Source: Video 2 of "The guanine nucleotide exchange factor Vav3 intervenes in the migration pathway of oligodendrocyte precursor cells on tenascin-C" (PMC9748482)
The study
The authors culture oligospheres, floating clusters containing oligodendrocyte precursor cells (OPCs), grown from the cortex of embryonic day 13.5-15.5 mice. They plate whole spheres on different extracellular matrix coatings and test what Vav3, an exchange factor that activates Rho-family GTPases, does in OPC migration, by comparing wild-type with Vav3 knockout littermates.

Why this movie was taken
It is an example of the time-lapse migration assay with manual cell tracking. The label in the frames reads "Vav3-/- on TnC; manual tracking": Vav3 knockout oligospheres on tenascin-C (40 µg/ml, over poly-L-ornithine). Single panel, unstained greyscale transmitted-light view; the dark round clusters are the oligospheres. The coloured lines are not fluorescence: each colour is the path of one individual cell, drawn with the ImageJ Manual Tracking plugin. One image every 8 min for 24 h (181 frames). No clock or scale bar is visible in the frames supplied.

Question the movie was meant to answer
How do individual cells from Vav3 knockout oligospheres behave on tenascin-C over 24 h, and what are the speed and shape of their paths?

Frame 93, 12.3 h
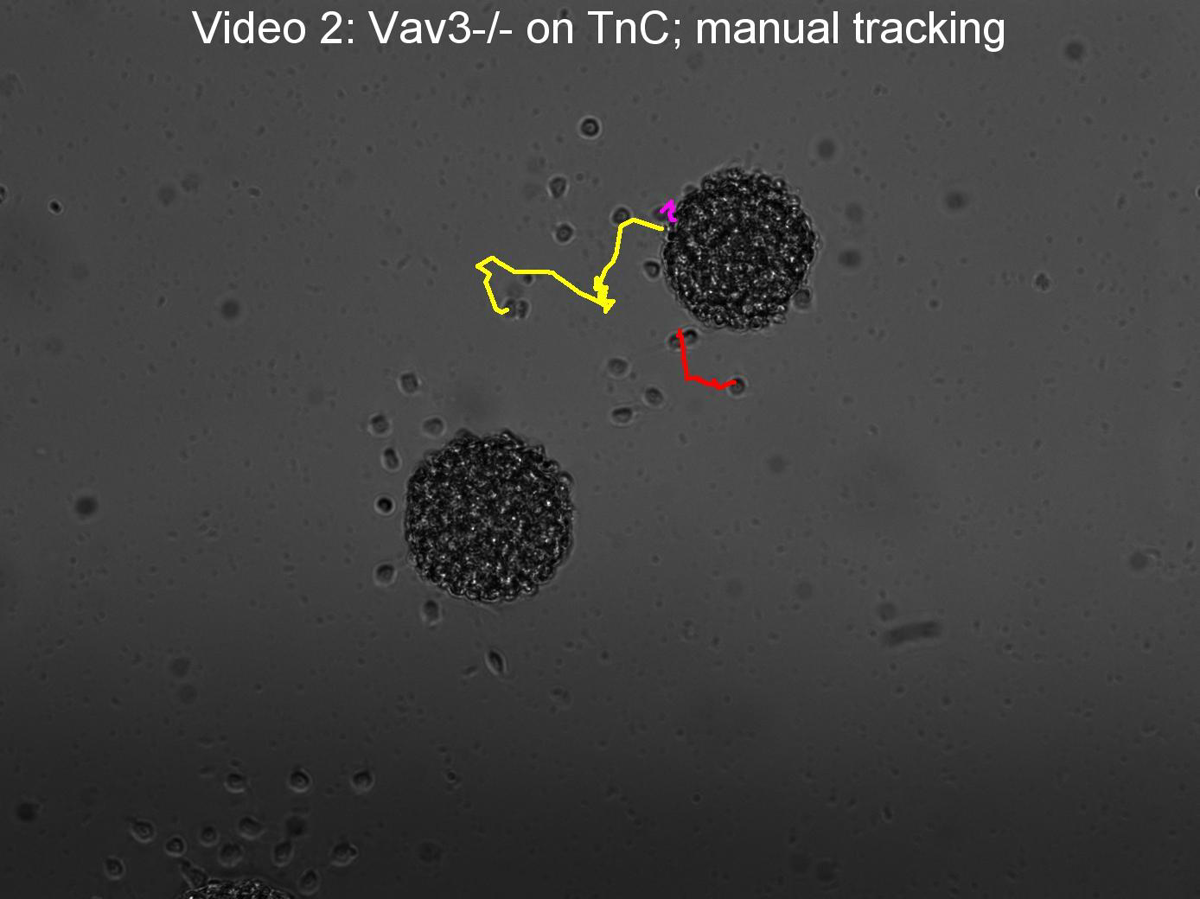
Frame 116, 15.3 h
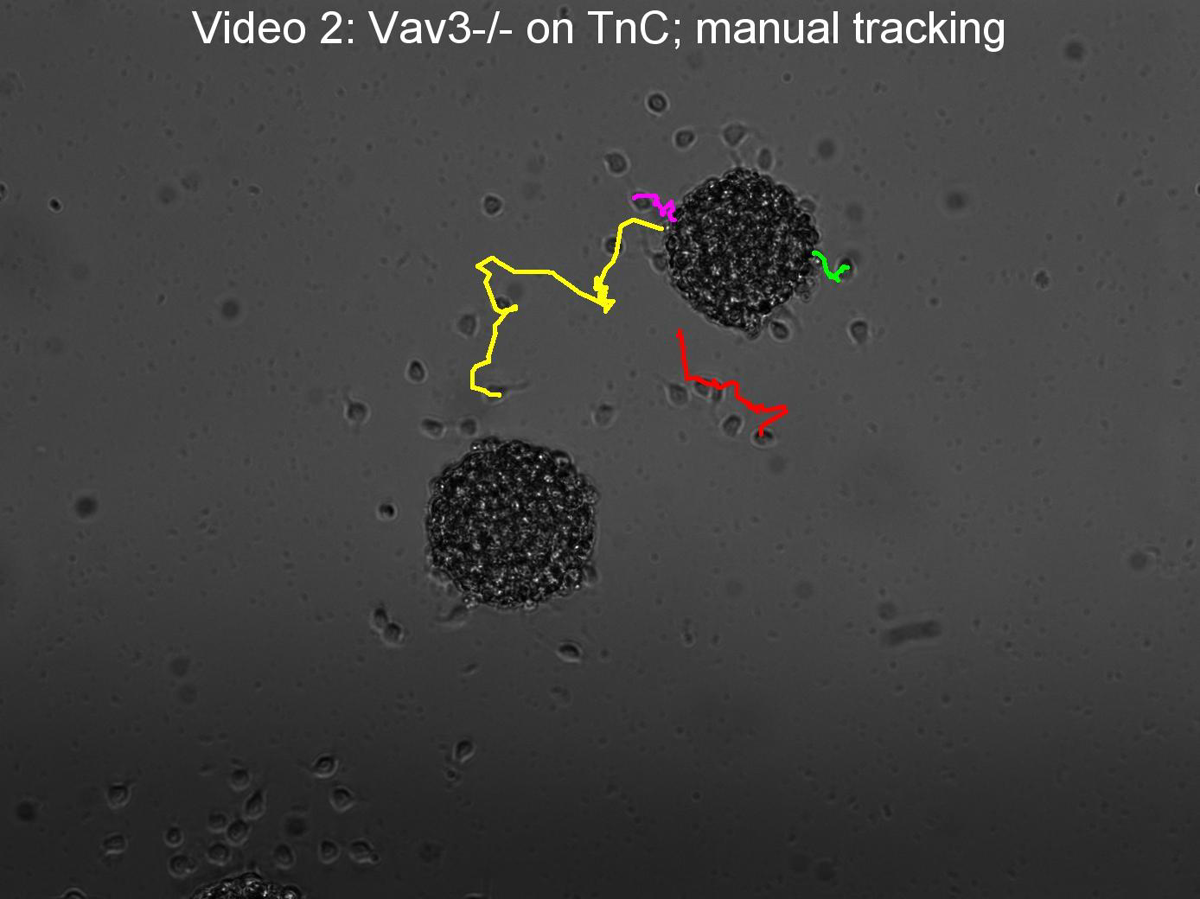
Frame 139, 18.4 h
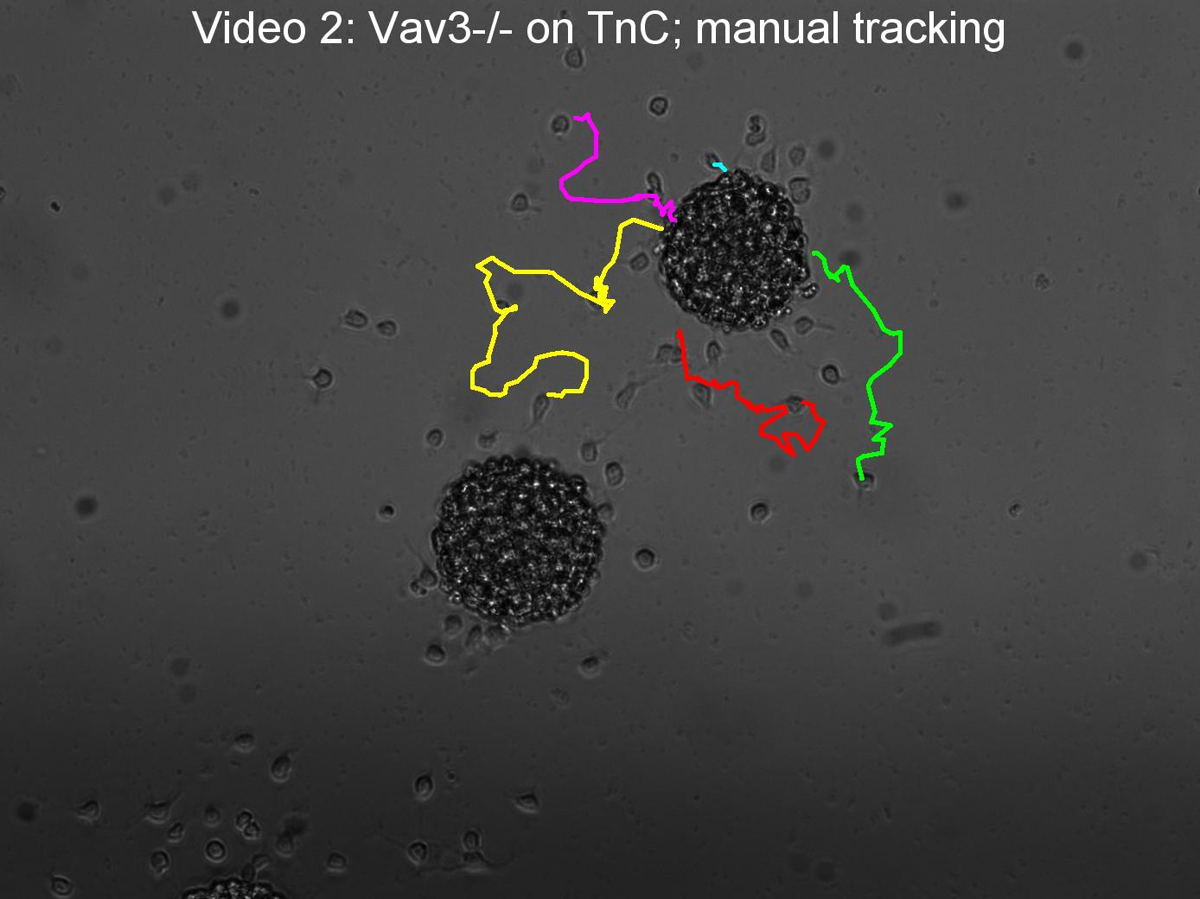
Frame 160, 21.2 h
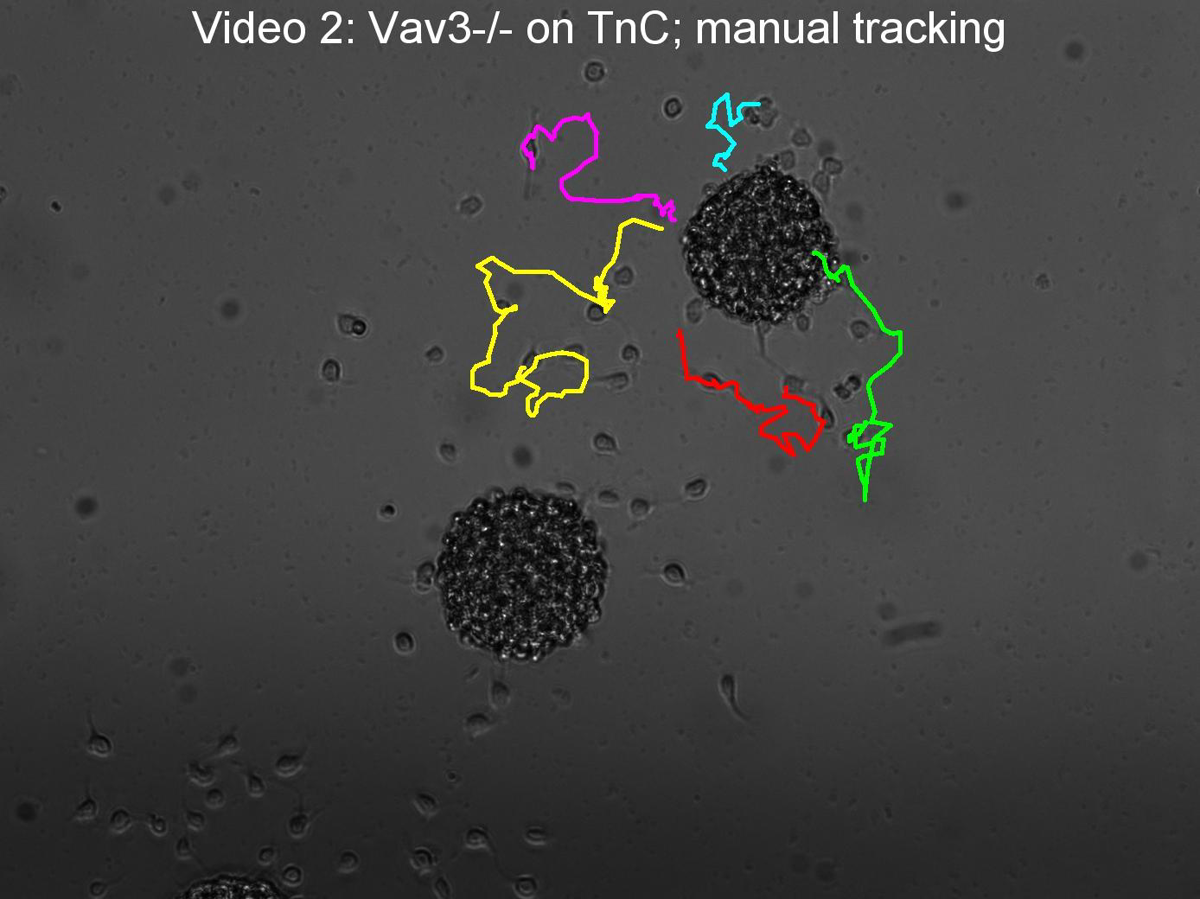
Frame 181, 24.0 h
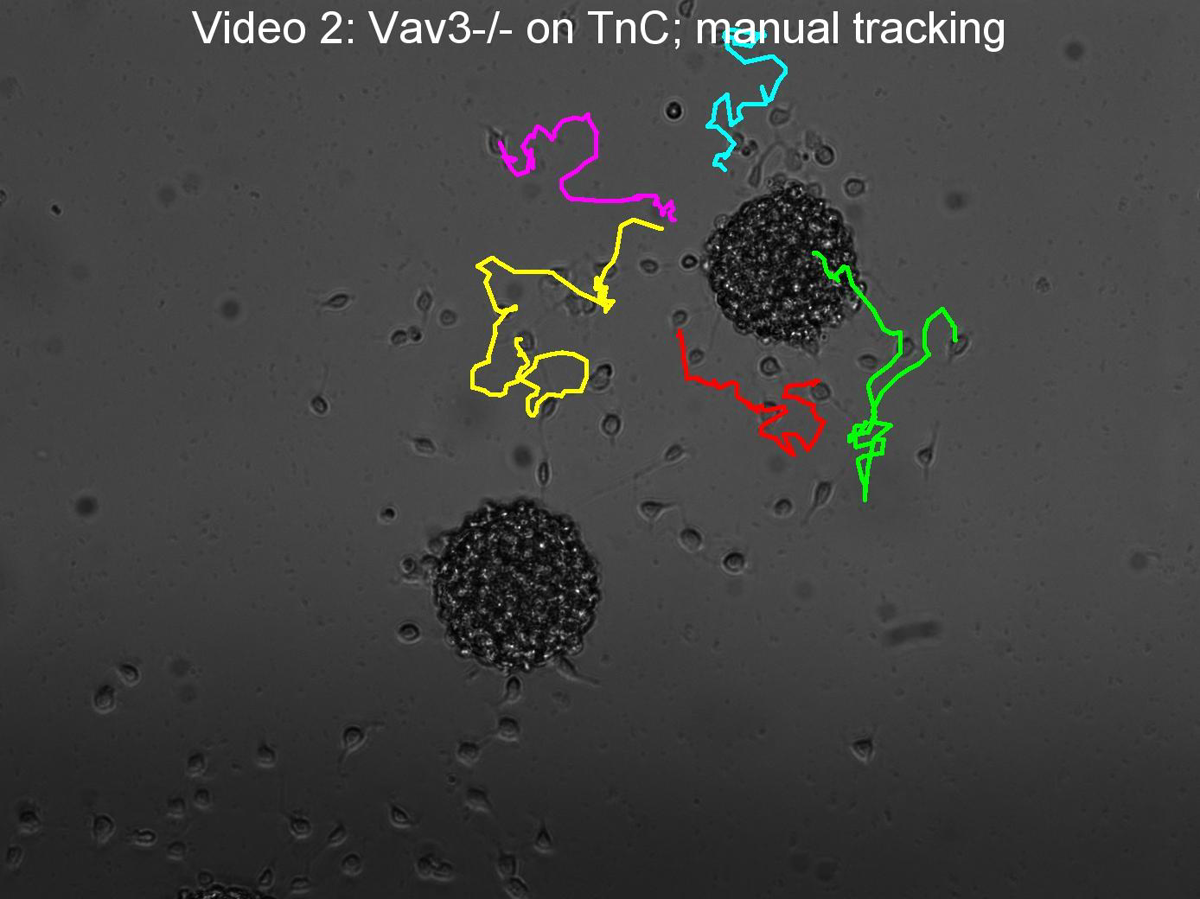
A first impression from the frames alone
A cell that ran far out returns almost along its own outward route. After its long run, the fourth cell reverses near 19.3 h and zigzags for about two hours over ground it has already crossed. After about 21.5 h it runs back nearly parallel to its outward path, offset by only about a fifth of a sphere diameter. A cell that simply loses direction should leave its reversal area at any angle. Retracing suggests a cue laid down earlier, such as matrix or membrane footprints deposited by the cell on a poorly adhesive tenascin-C coating. Attraction back to the sphere would also give a return. Chance is possible with one clear example, although the first cell also curls back across its own path. If the effect is real, the low net displacement would partly reflect path memory rather than failed polarity.

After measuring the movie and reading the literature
A cell doubles back, but probably by chance
One of five tracked brain precursor cells turned round and ran back loosely beside its earlier path, but none of the ten tracked cells in two movies retraced more than random walks built from its own steps and turns, so there is no good evidence that it follows its own trail.

What could not be tested comes first. Nothing in this transmitted-light movie shows a deposited trail, and only ten cells carry drawn paths, so self-guidance cannot be tested directly. My overlap test also misses loose following: an artificial half-retrace is found at 0-10 px offset, at 20 px only with the wide corridor, and not at 30 px. The real arms lie 19-41 px apart.

Oligodendrocyte precursors leave a Vav3 knockout sphere on tenascin-C, and one of the five tracked cells turns round. The path is real. The cell travels out until frame 142, reverses at 143, wanders over old ground until about 161, runs up and to the right until 175, then veers away. Image jitter of a few pixels, nearly all vertical, cannot produce this. 'Almost along its own route' is generous: the arms coincide only at the fork, then separate by up to a quarter of a sphere diameter. The cell does not reach the sphere.

I compared ten tracked paths, five knockout and five wild-type (Video 1), with random walks built from each cell's own steps and turns. None of ten retraces more than its walks at p<0.05. The green cell's retraced fraction is ordinary (p 0.26-0.45). Its longest antiparallel stretch, 171 px, is borderline with the 25 px corridor (p 0.03-0.08) and ordinary with narrower ones; one such value among ten tracks is expected about 40% of the time. This borderline value is the main measurement against my reading. The extraction also undercounts steps drawn exactly over old line.

The close view adds one thing. A neighbour divides at about frame 160, a daughter touches the tracked cell from the upper left at 163, and the cell leaves to the upper right. The timing is seen, in one event; the cause is untested. Contact-mediated repulsion is described for these cells in vivo. The earlier reversal at 142-143 has no visible contact, and at 173-175 the cell runs in contact with another.

The source paper plots speed, halo radius and cell number and suggests 'zigzag' paths; I found no analysis of direction or retracing. The nearest known work, PMC8257581, shows MDCK cells guided by their own footprints. Only a new cell type and coating would remain, and these data do not show it.

Conclusion: outline confirmed in 1 of 5 cells, interpretation not supported, most likely chance with possible contact steering.

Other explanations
(1) Guidance by the cell's own trail: about 10%. For: long antiparallel stretch and similar bends in 1 cell; footprints guide other cell types. Against: arms 19-41 px apart, 0 of 10 tracks exceed the null, cell leaves the route after 175. The deciding tests (trail staining, many cells, conditioned coating) cannot be run on this movie. (2) Attraction back to the sphere: about 5%. For: distance falls from 266 to about 172 px. Against: most of the fall is in the first few frames, it then stays at 172-210 px and ends rising. (3) Contact repulsion as main cause of the upward leg alone: about 35% for that leg, counted within the best explanation. For: timing in 1 event. Against: single case; at 173-175 the cell runs in contact with another cell without being driven off at once. (4) Tracking artefact or identity swap at 163: about 5%. Against: jitter too small, cell followed frame by frame. The remaining 5% is undecided.

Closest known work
Nearest: PMC8257581 (opened): MDCK cells on micropatterns reverse at the edge of visited ground and return over it, through footprints containing fibronectin and laminin. Same idea; differs in cell type, patterned confinement, isolated cells, and direct conditioned-substrate tests. What would be new here is only the cell type and coating, and that is not shown. PMC10431708 (opened): cancer cells follow membranous tracks left by fibroblasts; a different cell follows the trail. PMC8766310 (opened): review naming contact-mediated repulsion as an OPC spacing behaviour; supports the contact rival, but in vivo. PMC4058079 (abstract only): EphA repulsion through Vav2-RhoA in prostate cancer cells. PMC9748482 (source, opened): zigzag suggestion only.

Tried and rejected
Stage jitter as cause of the return (too small). Frame splice or identity jump at 142-143 (one cell in both frames, image shift about 3 px). Sphere attraction (distance plateaus, ends rising). Cell swap at 163 (cell followed). Automatic sphere segmentation was contaminated by halo cells, so positions read by eye from a check were used. Not attempted: automated tracking of untracked cells, and a count of contacts followed or not followed by turning, so contact steering rests on one event.

